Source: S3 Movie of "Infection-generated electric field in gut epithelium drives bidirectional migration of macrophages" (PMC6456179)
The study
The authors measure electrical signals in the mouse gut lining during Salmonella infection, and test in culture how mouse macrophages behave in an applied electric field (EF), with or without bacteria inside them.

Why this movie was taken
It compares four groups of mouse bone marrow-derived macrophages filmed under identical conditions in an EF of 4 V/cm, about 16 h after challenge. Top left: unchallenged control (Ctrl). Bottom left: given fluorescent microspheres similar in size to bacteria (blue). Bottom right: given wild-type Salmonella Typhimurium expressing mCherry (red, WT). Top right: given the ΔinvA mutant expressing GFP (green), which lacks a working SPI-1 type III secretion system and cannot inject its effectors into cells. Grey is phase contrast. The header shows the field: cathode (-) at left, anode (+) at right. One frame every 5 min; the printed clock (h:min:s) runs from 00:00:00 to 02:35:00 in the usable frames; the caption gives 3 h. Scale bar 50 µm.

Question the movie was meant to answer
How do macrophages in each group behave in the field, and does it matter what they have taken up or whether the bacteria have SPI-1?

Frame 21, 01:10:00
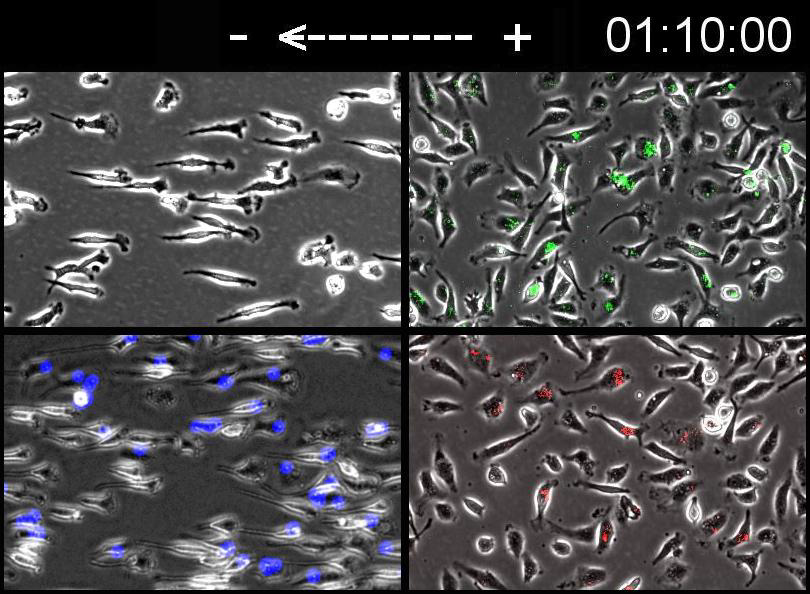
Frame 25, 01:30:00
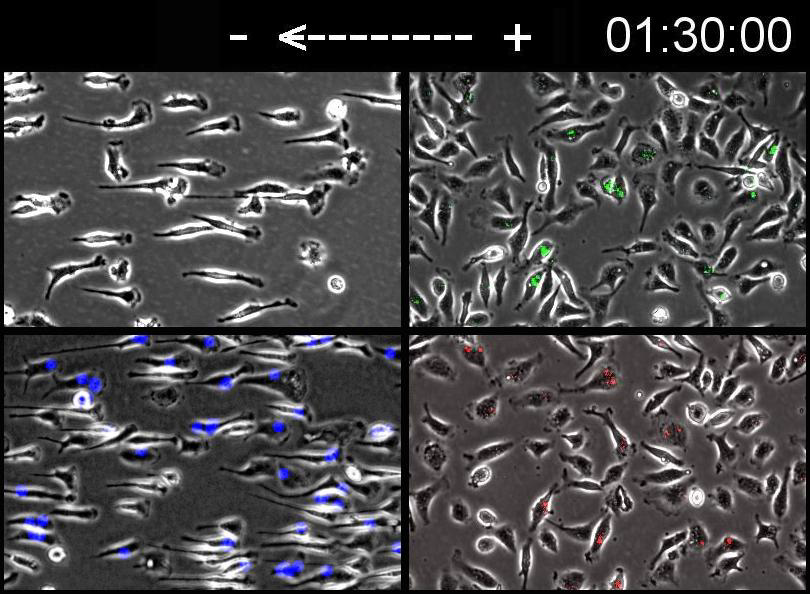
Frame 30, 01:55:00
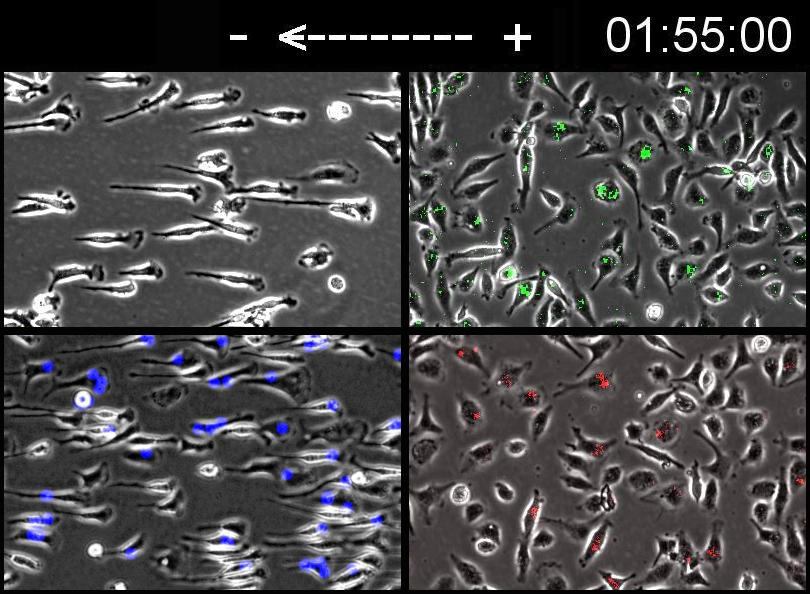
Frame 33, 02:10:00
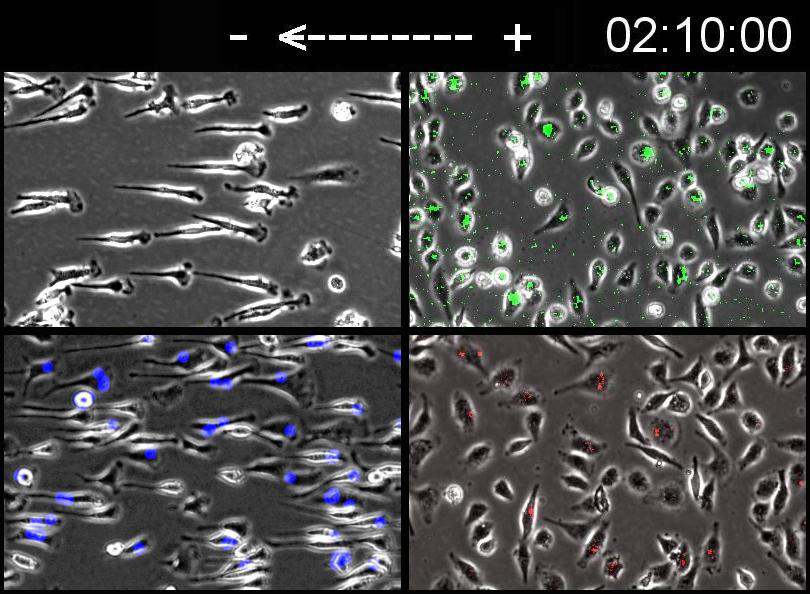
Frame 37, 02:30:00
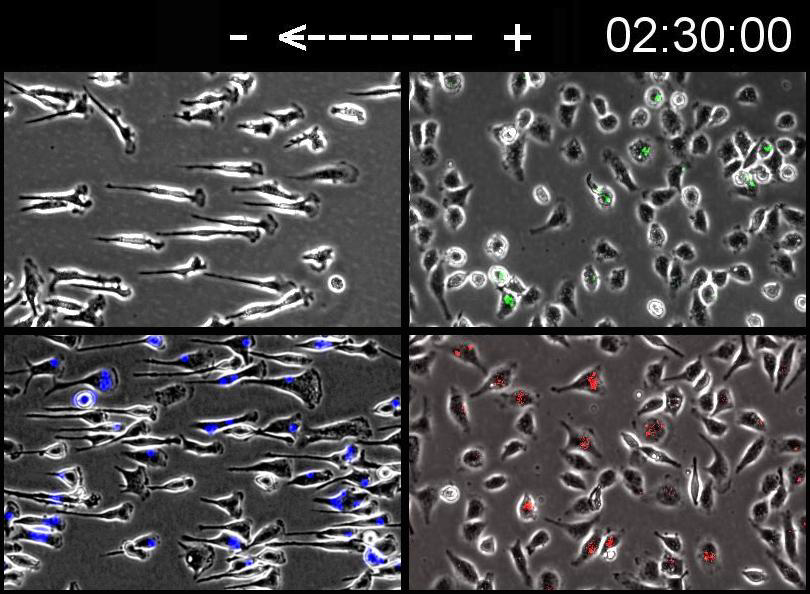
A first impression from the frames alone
Compact, barely spread control macrophages outrun the long polarised ones for about an hour. In frames: two compact cells that repeatedly round up, stretch across the field and respread keep moving anodally from about 01:15 to 02:20, covering very roughly 70 to 100 µm by eye (about 1 to 1.7 µm/min), and pass neighbouring spindles that hardly advance. Inference: the classical front-tail shape marks polarity but may be the slower mode, because strong tail adhesion brakes it. A weakly adherent, amoeboid-like mode could carry field guidance better. Passive electrophoresis toward the anode is also possible for a negatively charged, weakly held cell, though other rounded controls stay fixed. Both cells also touch spindle after spindle, so they may use neighbours as tracks.

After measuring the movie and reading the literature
Some compact macrophages outrun stretched ones, inconsistently
In this one film a few compact, shape-changing macrophages travel far past stretched neighbours that have almost stopped, but other compact cells stay put and a second control film shows no difference, so being compact is not shown to be a faster way of following an electric field.

The local observation is real, but the general claim drawn from it failed its first replication. In the control panel of S3, 5 of 7 compact cells moved toward the anode at over 1 µm/min, against 2 of 18 elongated cells (p = 0.007). In the matching S5 control it was 2 of 7 against 5 of 13 (p = 0.94). The S4 control, measured only automatically, also gives no advantage to compact cells.

Macrophages in S3 stretch along the field in the first half hour, and by about 75 min most have nearly stopped. Cells A and B then pass them at 1.17 and 1.82 µm/min for 65 min, rounding and respreading as they go. Three more cells behave similarly at 1.7 to 2.3 µm/min. Yet three compact cells stay put for 40 to 85 min, and two elongated cells advance their fronts at about 0.8 and 1.0 µm/min. The contrast also weakens when immobile round objects are counted (p = 0.08) or A and B are left out (p = 0.04, or 0.30 with the round objects). Tracks were read by hand by one unblinded reader. Automated tracking found no relation in S3, but it missed most fast cells because they touch neighbours.

I first suspected that tails hold spindles back and that release lets them run. Cell A fits: a stalled spindle that shortened and then ran. The population does not. After shortening, next-step speed was unchanged in all three control panels (p = 0.87, 0.97, 0.86), and one S5 cell shortened and hardly moved. What does hold, weakly, is that cells changing shape are faster in the following step (rho 0.29, 0.10, 0.35). That separates active from quiet cells rather than compact from stretched ones. Whether adhesion, actin or neighbour contact is responsible is untested, since none was imaged or perturbed.

Passive drift is unlikely: round objects stay put, movers zigzag and respread, and in S9 Fig compact control cells carry actin on the anode side. Slow drift of isolated round cells is not excluded.

The paper's figures that show migration (Figs 2, 3, 5, S5, S7, S9, S11) give direction, tracks and polarity, never speed by shape. The nearest known result, in zebrafish macrophages, is that speed does not depend on shape but rises with shape change (PMC8115330). What remains new is a small extension of that to an electric field, plus a caution that an anode-pointing spindle may not be migrating, which held in S3 and much less in S5.

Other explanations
1. A distinct weakly adherent amoeboid mode that carries guidance better: about 10%. For: 5 of 7 vs 2 of 18 in S3; fast cells are directed (net x/path 0.84-0.95). Against: S5 2 of 7 vs 5 of 13; 3 still compact cells in S3; S4 and S5 automated speed rises with elongation (rho 0.18, p=6e-6; 0.38, p=6e-5), though anodal velocity does not (0.05, p=0.18; 0.05, p=0.58).
2. Tail braking, with release letting a spindle run: about 15%. For: cell A, one clear case. Against: release test null in 3 of 3 panels, and e10.
3. Neighbours used as tracks: about 10%. For: A, C and D lie along spindles most of the time. Against: B crosses open ground f22-27. Not testable: spindles and field are parallel.
4. Passive electrophoresis or flow: about 3%. Against: immobile round objects; respreading, zigzag movers; S9 Fig shows compact control cells with an actin front facing the anode; the paper argues against electrophoresis. Not excluded: isolated round cells in S4 creep 0.16 µm/min in control and 0.19 after neuraminidase, and their attachment is unknown.
5. Mis-linked identities: about 2% for A and B.

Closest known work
Nearest, opened: PMC8115330, zebrafish macrophages: no significant velocity difference between round, amoeboid, star-like and elongated shapes, but velocity rises when shape changes. Same: my S3/S4/S5 shape-change correlation and the lack of a general shape effect. Differs: in vivo, 3D, no field. Left as new: only that the same appears in macrophages in an electric field.
PMC4749554 (opened): cancer cells in a Discontinuous protrusion/polarization/tail-retraction mode move faster than Continuous ones; no field.
PMC10427406 (opened): macrophages elongate, then detach the uropod and contract; leading edge 0.92 µm/min on glass; no field or shape-speed test.
PMC9582662 (opened): modelled cell contacts aid osteoblast electrotaxis.
PMC6370915 (not opened, abstract): fast rounded-amoeboid cancer cells.
Eight searches found no galvanotaxis speed-by-shape study in macrophages; 36 and much of 37 were off topic, so absence is weak evidence.

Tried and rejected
Compact shape as the general faster mode: not repeated in S5 by hand or S4/S5 automated. Release-then-run: null in all three control panels, so my earlier stick-slip account was lowered. Automated S3 tracking as a refutation: rejected, since it missed the visible fast cells. First automated pass also gave rho(AR, anodal velocity) +0.46, p=0.04 for f7-14 on 20 steps, opposite to the claim, not repeated with wider gates (0.19, p=0.25). Same-step shape-change correlations are partly built in, because stretching moves the centroid. Drift rejected. Bead and infected panels not tracked.

